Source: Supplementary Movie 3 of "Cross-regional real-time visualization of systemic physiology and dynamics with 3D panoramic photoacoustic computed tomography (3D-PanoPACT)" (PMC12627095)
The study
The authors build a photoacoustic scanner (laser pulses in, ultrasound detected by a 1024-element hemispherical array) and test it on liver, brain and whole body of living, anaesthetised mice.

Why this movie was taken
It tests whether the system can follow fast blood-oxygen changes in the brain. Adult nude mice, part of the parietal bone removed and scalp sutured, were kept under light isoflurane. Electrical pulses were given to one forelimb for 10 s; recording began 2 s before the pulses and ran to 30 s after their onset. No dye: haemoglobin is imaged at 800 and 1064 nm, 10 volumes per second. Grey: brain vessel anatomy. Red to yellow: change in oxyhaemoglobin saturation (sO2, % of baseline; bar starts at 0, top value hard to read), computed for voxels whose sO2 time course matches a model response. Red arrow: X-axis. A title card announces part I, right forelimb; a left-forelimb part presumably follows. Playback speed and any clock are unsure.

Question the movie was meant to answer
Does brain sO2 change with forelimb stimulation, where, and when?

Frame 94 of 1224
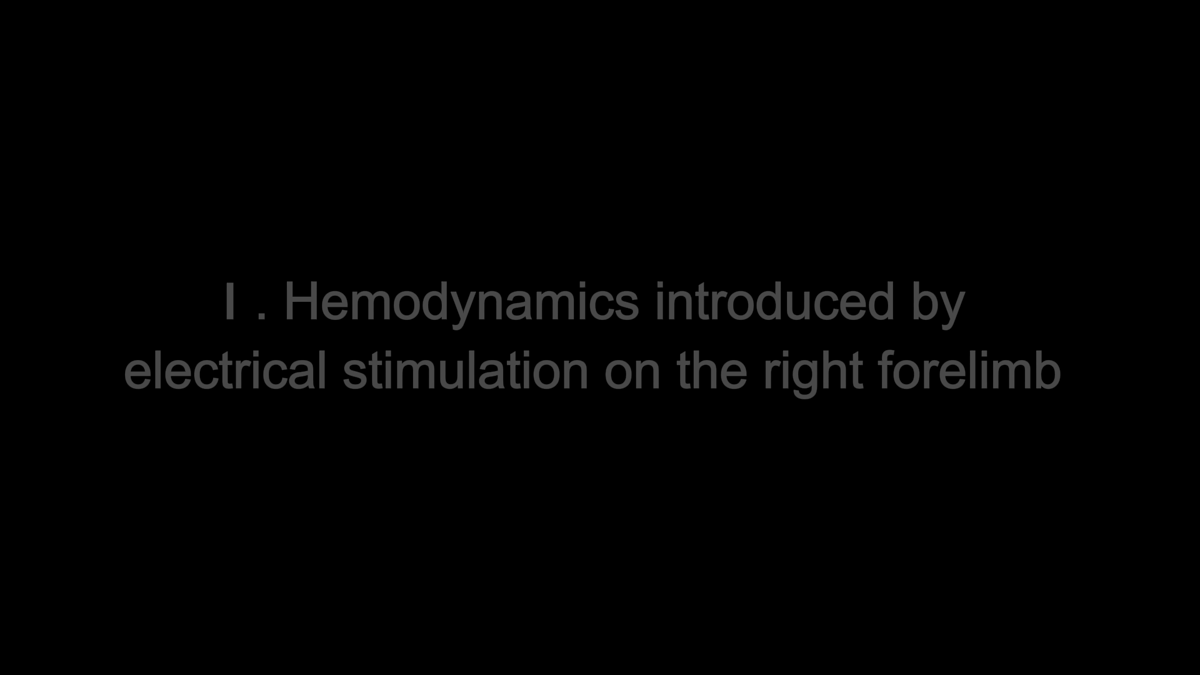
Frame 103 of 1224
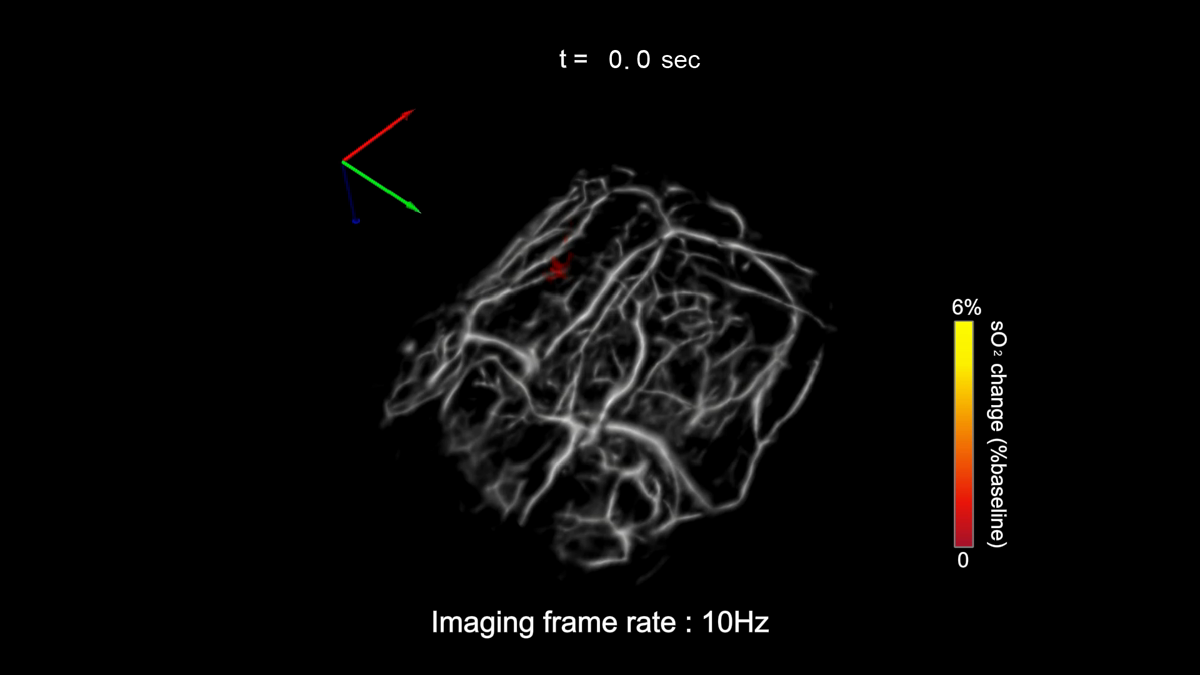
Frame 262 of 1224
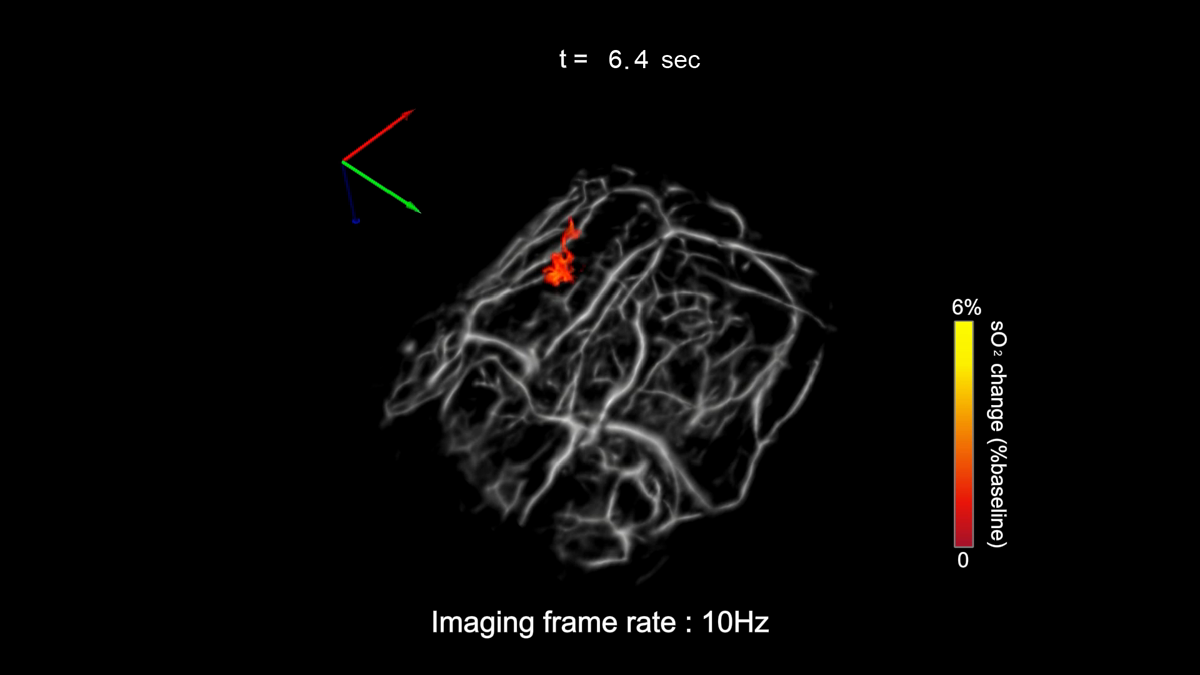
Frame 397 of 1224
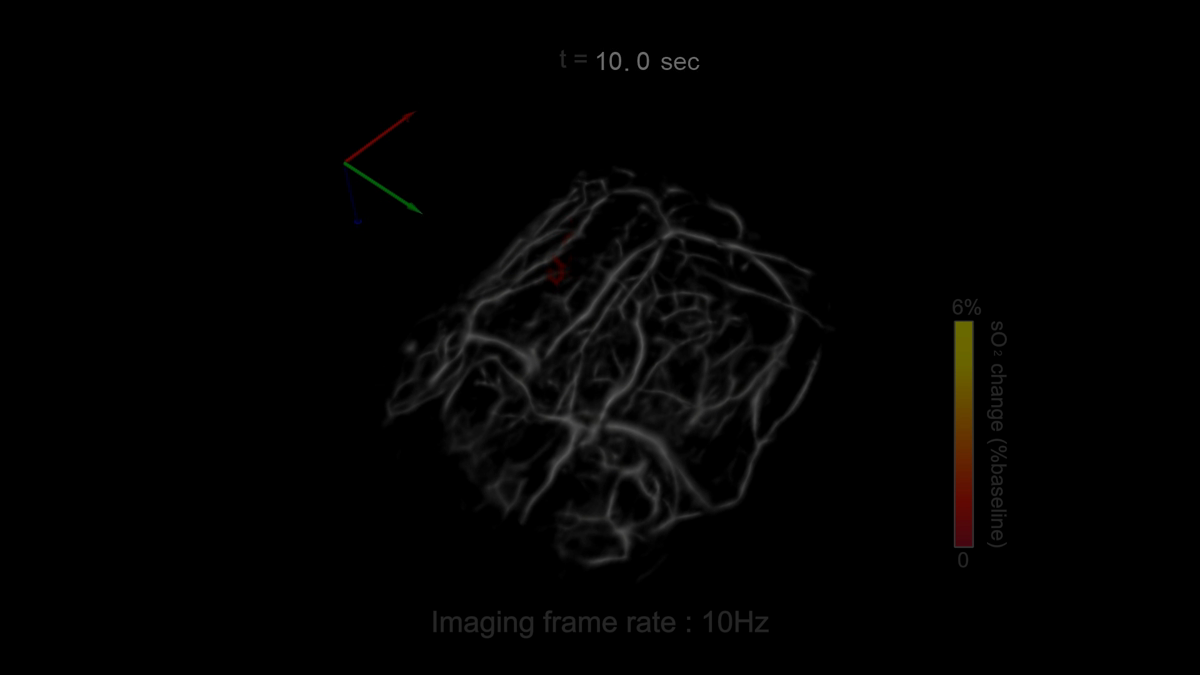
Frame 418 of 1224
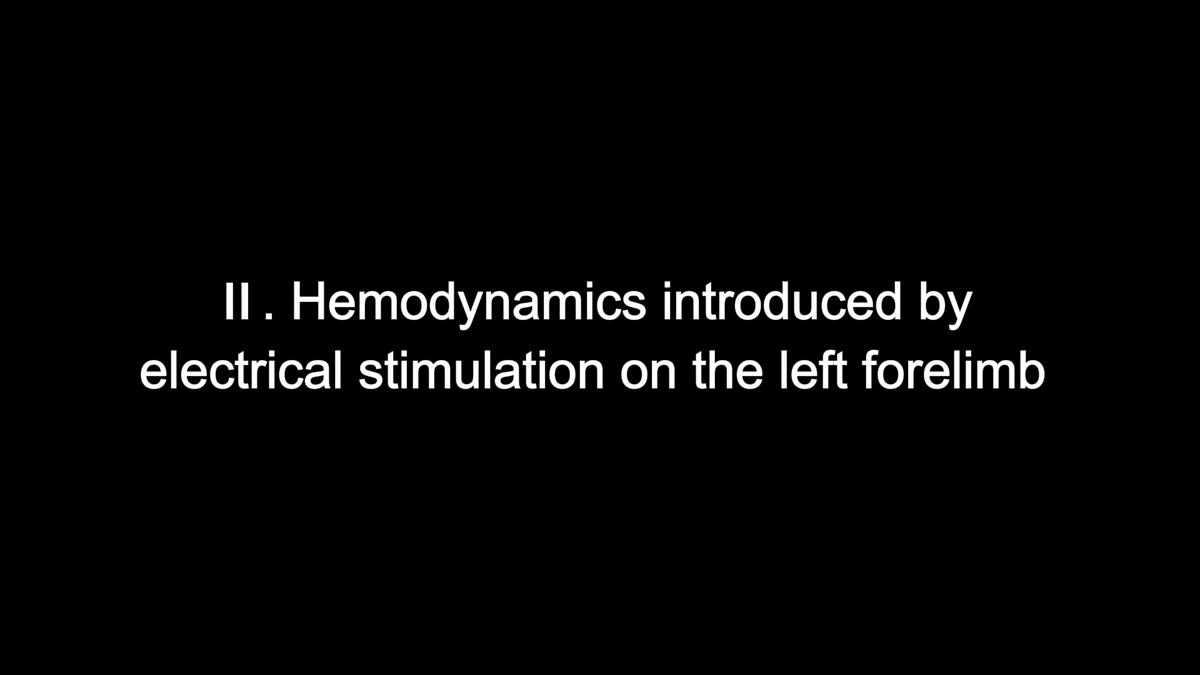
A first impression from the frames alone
Cortical oxygen gain is nearly gone before the 10 s pulse train should end. Seen: the gain is strong at 4.2-6.4 s on the clock, reduced at 7.0 s and near its starting level by 8.3 s. My notes record the left-forelimb gain also falling below half by about 7 s. The train should end at 10 s if zero is pulse onset, or at 12 s if zero is recording start, so either plausible clock start puts the fall inside stimulation. Calling it recovery would need zero to lie several seconds after onset, which fits poorly with the flat first 2 s. Known: adaptation and an early peak followed by a lower plateau are common in sensory cortex, but a near-complete return to baseline is more than a plateau. Inference: strong adaptation under isoflurane, recruited inhibition, arteriolar reconstriction, or oxygen use catching up with inflow. Time compression is another option: the gain lasts about 3-4 s on the clock, roughly what a 10 s train would occupy if the 32 s record were squeezed into 10 s, but the onset time would then not fit a 2 s pre-stimulus period.

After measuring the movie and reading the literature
Early oxygen loss is a movie-clock artefact
In the movie the brain's oxygen gain seems to vanish before the forelimb pulses should stop, but the paper's own graph shows both somatosensory responses (2 of 2) peaking at about 16-18 s, after the pulses ended, so the movie's 10-second clock cannot be read as true time since the pulses began.

The decisive test, raw volumes with logged pulse times, could not be run here. What can be said comes from the movie's colours and the paper's own graph.

The fall is real in the pixels, in 2 of 2 trials. In the right-forelimb trial the red index in the responsive voxels goes from 19 in the first 2 s to 57 at 4-6.5 s and back to 20 after 8.3 s; the left-forelimb trial gives 14, 44 and 8. The opposite hemisphere is quiet or nearly so. This is one trial per limb, apparently in one mouse.

The biological reading needs on-screen seconds to count from pulse onset or recording start. Fig. 4j,k plots the same somatosensory responses to about 31 s with the 10 s train shaded. In 2 of 2 curves the gain is still rising when the pulses stop. Peaks are at about 15.7 and 17.5 s, and half-maximum falls at 22.4 and 21.4 s (digitised by eye). The text agrees: the peak lags 5-10 s after stimulation. So the fall belongs after the train, about 95% likely.

How the clock came to mislead is less certain. A threefold squeeze is my best account (about 85%). With a common zero the best stretch is 2.85-3.3, where 3.1 is expected, and unstretched fits near zero offset fail. But a late excerpt at true speed, starting 11-12.5 s into the record, correlates nearly as well on the right and equally or better on the left. I prefer the squeeze because both movie trials begin and end dark, while the excerpt would begin bright on the right (3.9%) and end at 0.74 of peak, against 0.35-0.55 in the movie. Colour is not linear in sO2, so this is moderate evidence. Both accounts refute the finding.

Other results count against a tidy story. The left-limb rise, even stretched, comes at about 9.5 s against 13.2 s in the figure. The paper's voxel criterion (correlation above 0.95) is met by the stretched traces only with a 4-6 s model delay, and the paper's own mean curves also miss it undelayed (0.59 and 0.29).

In the mouse studies I opened, prolonged stimulation gives a plateau or a late peak, not disappearance during stimulation (PMC4517464; PMC7317444), though anaesthetics differ. Genuine near-complete adaptation is left at about 3%. Nothing biological is new; timing should be read from Fig. 4, not from the movie's clock.

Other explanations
1. Ten-second excerpt at true speed, clock zero about 11-12.5 s into the record, after the train (about 10%). For: unstretched r 0.63-0.78 and 0.76-0.81, which in the left trial is as good as or better than stretching. Against: on the right the figure would start at 3.9% and end at 0.74 of its peak, while the movie starts dark and ends at 0.35-0.55; on the left end/peak is 0.38 in the figure and 0.17-0.21 in the movie (colour is not linear in sO2, so moderate evidence). It also places the fall after the train, so it too refutes the finding.
2. Genuine adaptation, inhibition or oxygen use with near-full loss during the train (about 3%). For: the literal clock. Against: 0 of 2 somatosensory curves in Fig. 4j,k shows it; other mouse work shows peak then plateau (PMC4517464) or a BOLD peak at about 9 s or at stimulus end of a 20 s train (PMC7317444), under other anaesthetics.
3. Figure axis wrong and movie right, or movie made from another trial or filtering (about 2%). For: the left-limb rise mismatch. Against: Methods durations and the figure axis agree.
4. Drift or rendering alone creates the fall. Against: stable anatomy and quiet opposite mask. It may explain flicker.

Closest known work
PMC12627095 (source, opened): the same responses on a full time axis; this already answers the finding.
PMC4517464 (opened, passages; nearest outside paper): anaesthetised mice, 16 s whisker stimulation, HbO2 peak then plateau then return after stimulation. Same: oxygen course during a long stimulus. Differs: gain does not vanish during it; other stimulus and anaesthetic.
PMC7317444 (opened, passages): 20 s forepaw stimulation, BOLD peak about 9 s or at stimulus end under ketamine/xylazine; very small response to 4 s under isoflurane.
PMC9443457 (opened, passages): photoacoustic tomography, 20 s hindlimb stimulation, sO2 half-peak at about 7.1 s.
PMC7289453 (search opening only): initial dip.
Left as new: nothing biological; only a display-timing caution for this movie.

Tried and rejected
Fixed-threshold cluster area was too noisy. Colour-bar lookup failed, so no percent values are claimed from the movie. Movie 1 and Movie 5 show no clock, so they cannot test it. Movie 2's displayed trough is near 7 min against about 290 s in Fig. 4d, but its zero is not defined, so this is kept only as a hint. Voxel selection as independent proof was downgraded, because the paper's own mean curves miss the 0.95 cut without a delay. Correlation as a discriminator between a squeezed record and a late excerpt was downgraded after a check. Counting distinct volumes was not attempted: only every third frame was kept and both clock readings predict a new volume in each. Curves were digitised by eye.

